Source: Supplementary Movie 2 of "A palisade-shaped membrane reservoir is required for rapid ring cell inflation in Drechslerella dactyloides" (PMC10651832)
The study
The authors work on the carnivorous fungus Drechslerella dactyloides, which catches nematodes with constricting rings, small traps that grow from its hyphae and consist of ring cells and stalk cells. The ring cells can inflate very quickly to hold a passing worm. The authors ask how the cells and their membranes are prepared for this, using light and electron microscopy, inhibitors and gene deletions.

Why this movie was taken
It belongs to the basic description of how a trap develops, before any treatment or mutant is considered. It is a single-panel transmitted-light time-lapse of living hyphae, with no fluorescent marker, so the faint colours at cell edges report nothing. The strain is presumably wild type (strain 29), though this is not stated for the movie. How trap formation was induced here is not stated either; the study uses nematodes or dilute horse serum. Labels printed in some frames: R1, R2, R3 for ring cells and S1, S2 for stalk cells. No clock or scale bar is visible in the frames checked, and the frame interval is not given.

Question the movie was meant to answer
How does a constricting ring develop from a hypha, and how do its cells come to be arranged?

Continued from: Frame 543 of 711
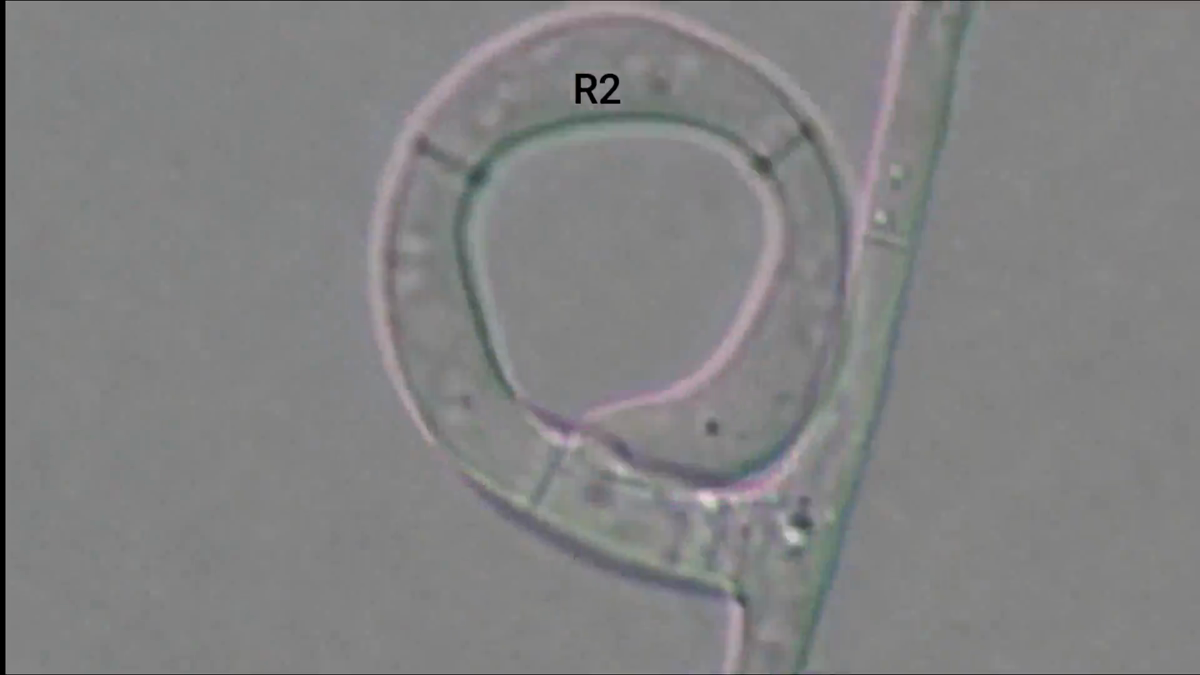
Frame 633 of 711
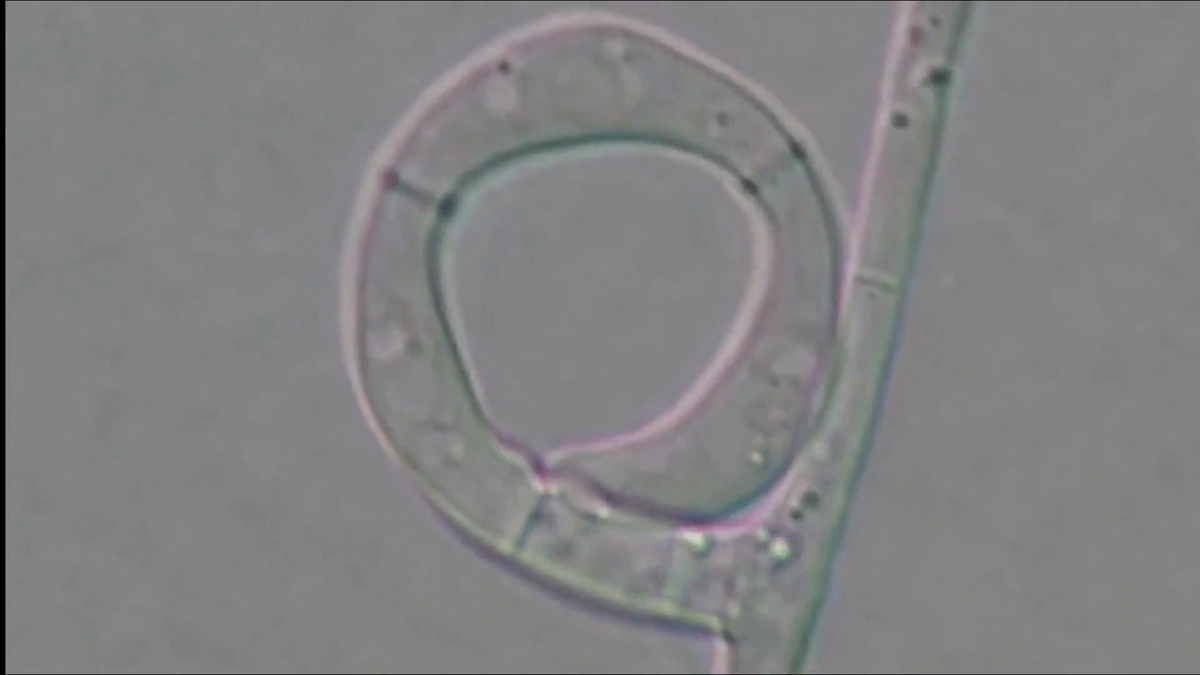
The three-cell ring is now growing rather than dividing. R1 and R2 each lengthen by roughly 5%, and the crown moves away from the stalk by about a third of a branch width, while the stalk cell keeps its length. R2 also becomes slightly thicker midway along, though its two septa barely widen. This fits slow turgor-driven expansion of side walls that still yield, with the cross-walls restraining the cell ends. Growth slows late in the interval, when the lumen has almost stopped widening. Both ring septa persist through focus changes, and no further one appears.

The stalk side stays closed. The pale layer across the bud's mouth persists, fading only with defocus, and in the sharper late views it lies between two dark lines, one facing the terminal cell and one facing the stalk cell, that converge at the top of the distal septum. A complete wall between stalk and terminal ring cell would look like this. A pinched notch still separates R1's inner wall from the terminal cell's, so the ring's two ends touch without an obvious opening.

Rounder pale bodies, probably vacuoles, stand out in all three ring cells, although focus affects how many show. In the stalk, a cross-line becomes easier to follow, with another nearer the parent hypha; these may bound a second, short stalk cell, but granules still obscure the base.

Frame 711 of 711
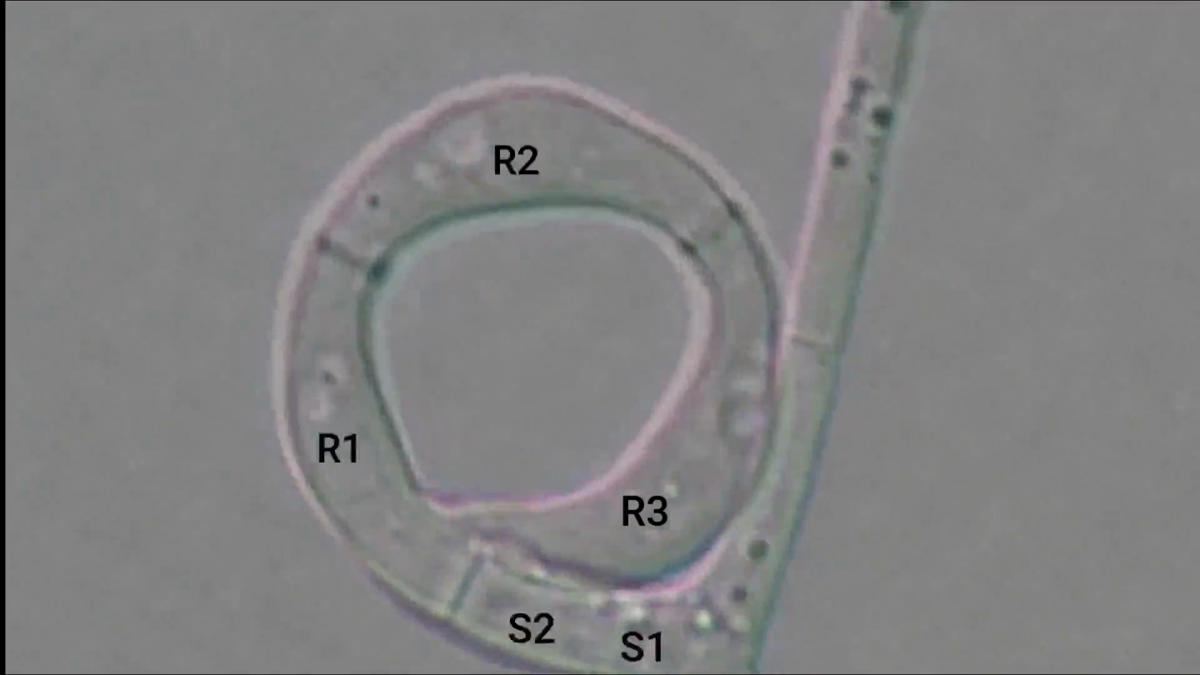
The terminal ring cell, now labelled R3, is merging with R1, apparently completing the closed ring. The dark, pinched notch where their inner walls met shrinks to a cusp and is gone by about frame 663. The corner then shifts along R1, away from the distal stalk septum, and a neck opens that is about a third of a branch width at its narrowest, with no wall visible across it. This fits local wall removal followed by fusion and outward expansion under turgor. The authors' F2 label at this site probably marks a second fusion, although cytoplasmic exchange is not shown and a thin wall could be missed. The neck opens on R1's side of the septum, while the double dark outline between R3 and the stalk cell persists. R3 therefore seems to have exchanged its early link with the stalk for one with its ring neighbour.

R1, R2 and the crown have nearly stopped expanding, suggesting stiffer walls. Both ring septa persist. The basal septum, where it was last clear, lies between the S1 and S2 labels, so S2 is the stalk cell that made the bud and S1 the short cell next to the parent hypha, although granules now obscure that wall. The finished layout is three ring cells on two stalk cells; readiness to inflate is not tested here.

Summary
A *Drechslerella dactyloides* hypha builds its constricting ring by bending one apically growing branch into a loop, then dividing it and rejoining its ends. No clock is given, so times are frame numbers. From frames 1 to 211 the branch lengthens slowly at its tip and curves inward, probably through biased outer-flank growth, while older wall mostly holds its shape. Around frame 150, before closure, a cross-wall separates the future ring from the stalk. The tip appears to touch the stalk at about 240 and creeps along it; a small bud rises from the stalk cell from about 273, and bud and tip share one outline by 353. R1 is then cut off by 373. At about 500 a layer, probably a wall, closes the bud's mouth, and a second septum separates R2 from R3 by 525–543. Slow expansion, probably driven by turgor, enlarges the ring until about 600. From about 660, R3 and R1 appear joined. Rapid inflation never occurs here.

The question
The movie answers the question partly: clearly for ring shape and cell order, less so for fusion. A single branch curls by tip growth (1–211), reaches its own stalk (211–283), and is divided in sequence from the stalk toward the tip: stalk–ring septum by 151, R1–R2 by 373, R2–R3 by 525–543. The finished trap has three ring cells on stalk cells S1 and S2; the basal septum, present as a band from the start, lies between those two labels. F1 (289) and F2 (about 645) probably mark two fusions: tip with the stalk's bud, then R3 with R1. Wall-free necks support both, but cytoplasmic exchange is never shown. The branch's emergence precedes the movie, and nuclear division and wall chemistry cannot be seen.

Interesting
First, dark bodies sit on facing walls at both ring septa well before each line forms (from about 315 for R1–R2; by 480 for R2–R3) and persist afterwards, but are not obvious at the stalk septum. They look like a collar seen in optical section, perhaps thickened wall or septation machinery; Woronin bodies fit less well, being tethered at the pore in most ascomycetes [PMC2690989]. The order is secure, identity a guess. Tagged septins and Hex1, plus electron microscopy, would test this.

Second, the bud rises only after apparent tip contact (about 240, then 273). Contact may trigger local wall softening. The order is fairly clear, causation uncertain. Holding the tip away with a micropipette or ablating it before contact should prevent the bud.

Third, the ring seems to swap partners. The neck between stalk and terminal cell is free of visible wall at about 353–500, then bridged, at about the stage when R2 and R3 divide; only later does R3 open toward R1. Sealing off the stalk could keep pressure within the ring cells. Closure is fairly secure, the purpose a guess. In the paper's inflation movie, neighbouring inflated cells look walled off at all three junctions, so the R1–R3 opening may be temporary. Photoactivating GFP in the terminal cell at each stage, with serial electron microscopy, would test it.

